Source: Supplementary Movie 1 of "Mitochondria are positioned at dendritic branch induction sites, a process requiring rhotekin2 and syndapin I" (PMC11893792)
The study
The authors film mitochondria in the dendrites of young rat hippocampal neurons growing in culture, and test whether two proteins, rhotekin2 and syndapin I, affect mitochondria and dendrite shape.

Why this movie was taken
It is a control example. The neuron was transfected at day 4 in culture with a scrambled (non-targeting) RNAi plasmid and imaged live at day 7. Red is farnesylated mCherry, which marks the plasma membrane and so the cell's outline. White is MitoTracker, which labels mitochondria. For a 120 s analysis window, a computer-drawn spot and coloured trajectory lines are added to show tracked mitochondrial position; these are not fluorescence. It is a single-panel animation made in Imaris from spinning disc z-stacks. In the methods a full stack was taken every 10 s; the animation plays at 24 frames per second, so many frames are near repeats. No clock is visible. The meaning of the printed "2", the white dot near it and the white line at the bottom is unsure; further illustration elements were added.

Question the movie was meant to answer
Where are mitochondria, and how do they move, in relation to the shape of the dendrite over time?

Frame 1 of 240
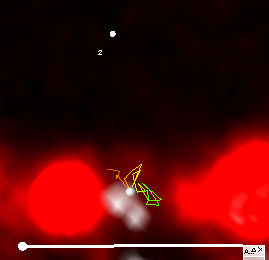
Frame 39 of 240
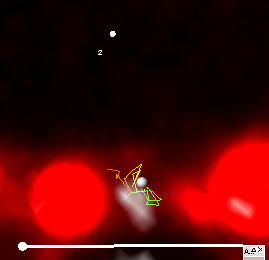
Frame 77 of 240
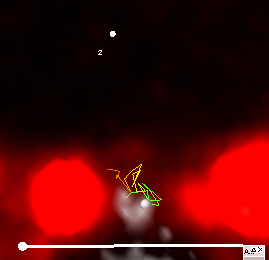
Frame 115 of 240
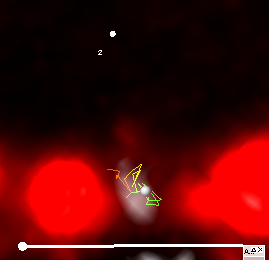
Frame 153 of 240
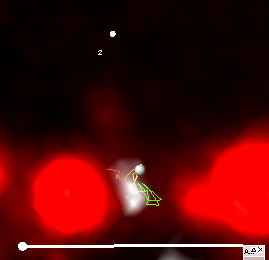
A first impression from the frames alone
A new protrusion starts at the piece of shaft already occupied by a resident mitochondrion. Seen: the mitochondrion stays in one short piece of shaft from frame 1. Near frame 77 the mCherry-marked membrane facing it begins to rise, it is a clear outgrowth by 103, and no other visible stretch of edge does this. Known: mitochondria supply ATP and buffer calcium locally, and in other neurons they are needed for normal branching. Inference: the resident mitochondrion could mark or license the site, or one scaffold could specify both. This is a single event in a short field with only one clear shaft mitochondrion, so chance remains open.

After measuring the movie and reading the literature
New dendrite branch starts beside a parked mitochondrion
In this one control movie a new dendrite sprout rises within about 0.2 micrometres of a mitochondrion that was already parked there, but this is the main result the source paper itself counts and plots, and whether the mitochondrion causes the sprout was not tested.

What is not tested comes first: in none of the four movies was a mitochondrion moved or removed, so whether it causes the sprout is open.

A young dendrite branches by pushing out a thin protrusion. The first reader saw one rise exactly where a mitochondrion was already sitting. In this one event that is right. The 240 frames contain 21 distinct images, and the field is about 3.3 um wide. The mitochondrion's centre stays between x=125 and 142 px in all ten distinct images from frame 1 to 102. The facing membrane rises 7-8 px at frame 77, within earlier fluctuation, then 11-14 px at frame 89 and 25-29 px at 102, while the rest of the edge stays flat. The offset is 0.1-0.2 um. The mitochondrion had been there 70-80 s. Later it drifts 0.35 um with the base.

The other movies agree only in part. In the second control, mitochondrial signal lies over the base at onset, but most of it was elsewhere beforehand: co-location repeats in 1 of 1, prior residence in 0 of 1. With syndapin I knocked down, the branch starts 1.0-1.3 um away. With rhotekin2 knocked down, the leaning outgrowth is centred 0.6-0.7 um away, yet its broad first rise reaches the mitochondrion, so this is a weak negative. All are chosen examples.

This is the paper's headline. In 48 control sites mitochondria occupy the central micrometre with probability 0.58 one minute before branching, 0.77 at onset and 0.75 after, against 0.33 expected, and this movie is cited. Both knockdowns weaken the placement, and mitochondria are slower at branch sites. The comparison the first reader proposed has largely been done.

The interpretation is partly supported: association is published, licensing is not shown. Rhotekin2 knockdown roughly halves protrusion starts, but removes a scaffold protein as well as the placement, a confound a reviewer raised. The Discussion allows that local actin tethers the mitochondrion instead. In cortical axons, mitochondria follow branch formation, so direction cannot be assumed.

Verdict: real, already in the source paper. What remains is to move mitochondria without touching rhotekin2 or syndapin I and count initiations. I found no such dendrite experiment in eight searches, which does not prove there is none.

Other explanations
1. Chance in this single event. For: the mitochondrion covers about 40-50 of 269 px, so a random base would overlie it in roughly 15-20% of cases (inference), and the crop is centred on the protrusion. Against as a general account: 0.58 at -60 s versus 0.33 expected, n=48 sites; 1.5 versus 0.8 mitochondria per um, n=24 neurons. About 0.2 for this event; under 0.05 for the published population.
2. Common scaffold, or site specified first and mitochondrion captured. For: the model figure shows recruitment and tethering at the site; the Discussion says local F-actin may help tether mitochondria; Movie 3 signal reaches the base only around onset. Against: here the mitochondrion was present before any visible rise, though invisible specification could be earlier. About 0.6.
3. Mitochondrion strictly required. Against: Movie 4 protrudes 1.0-1.3 um from it; rhotekin2 knockdown about halves protrusion events but does not abolish them. Under 0.05. The drop in events does not isolate mitochondria, since rhotekin2 itself is removed.
4. Display artefact. Against: background red 10-13 throughout, rest of edge steady, mitochondrial bleed excluded. Under 0.03.
5. Mitochondrion of a neighbouring cell, as a reviewer warned. Against: inside the mCherry contour and moves with the base. About 0.05.

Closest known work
PMC11893792 (opened): the same finding, in the same movie, with counts; nothing observational is left as new. Only a direct displacement test is missing in what I read.
PMC10958033 (opened): cortical axons; mitochondria follow rather than precede collateral formation and support stabilisation, tested with local light inactivation; it contrasts this with sensory axons, where recruitment is a prerequisite. Different compartment, opposite order.
PMC4749546 (opened): retinal ganglion cell dendrites; over 15-fold enrichment at established branch points, emerging gradually. Not initiation.
PMC8440873 (opened, review): mitochondria stall at axon branch sites, citing Spillane 2013 and Courchet 2013. Axons.
PMC5067282 (abstract only): Miro1 loss depletes distal dendritic mitochondria and reduces dendritic complexity; no single-site timing.
PMC6168249 (abstract only): actin blobs stall where dendrites later branch; supports rival 2.

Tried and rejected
Onset firmly at frame 77: rejected, the rise is no larger than earlier edge fluctuations. Fixed mitochondrion throughout: rejected, 0.35 um drift. Both knockdowns as clean negatives: rejected. In Movie 2 the tracker's 0.6-0.7 um offset measures a leaning outgrowth; at frame 155 its rise spans the 85-165 px bins and overlaps the mitochondrion at 142-169 px, so root offset is smaller and uncertain. An apparent earlier bump in Movie 2 at frame 138, 0.2 um from the mitochondrion, disappears when the mitochondrial channel is subtracted. Edge tracking in Movie 3 failed because the shaft shifts; replaced by red signal in a band above the shaft. Tracker output for Movie 1 before onset and Movie 4 after frame 148 is not meaningful and was not used. Movie 4 has a dim first image as its only baseline, so its position, not its rise, was used.

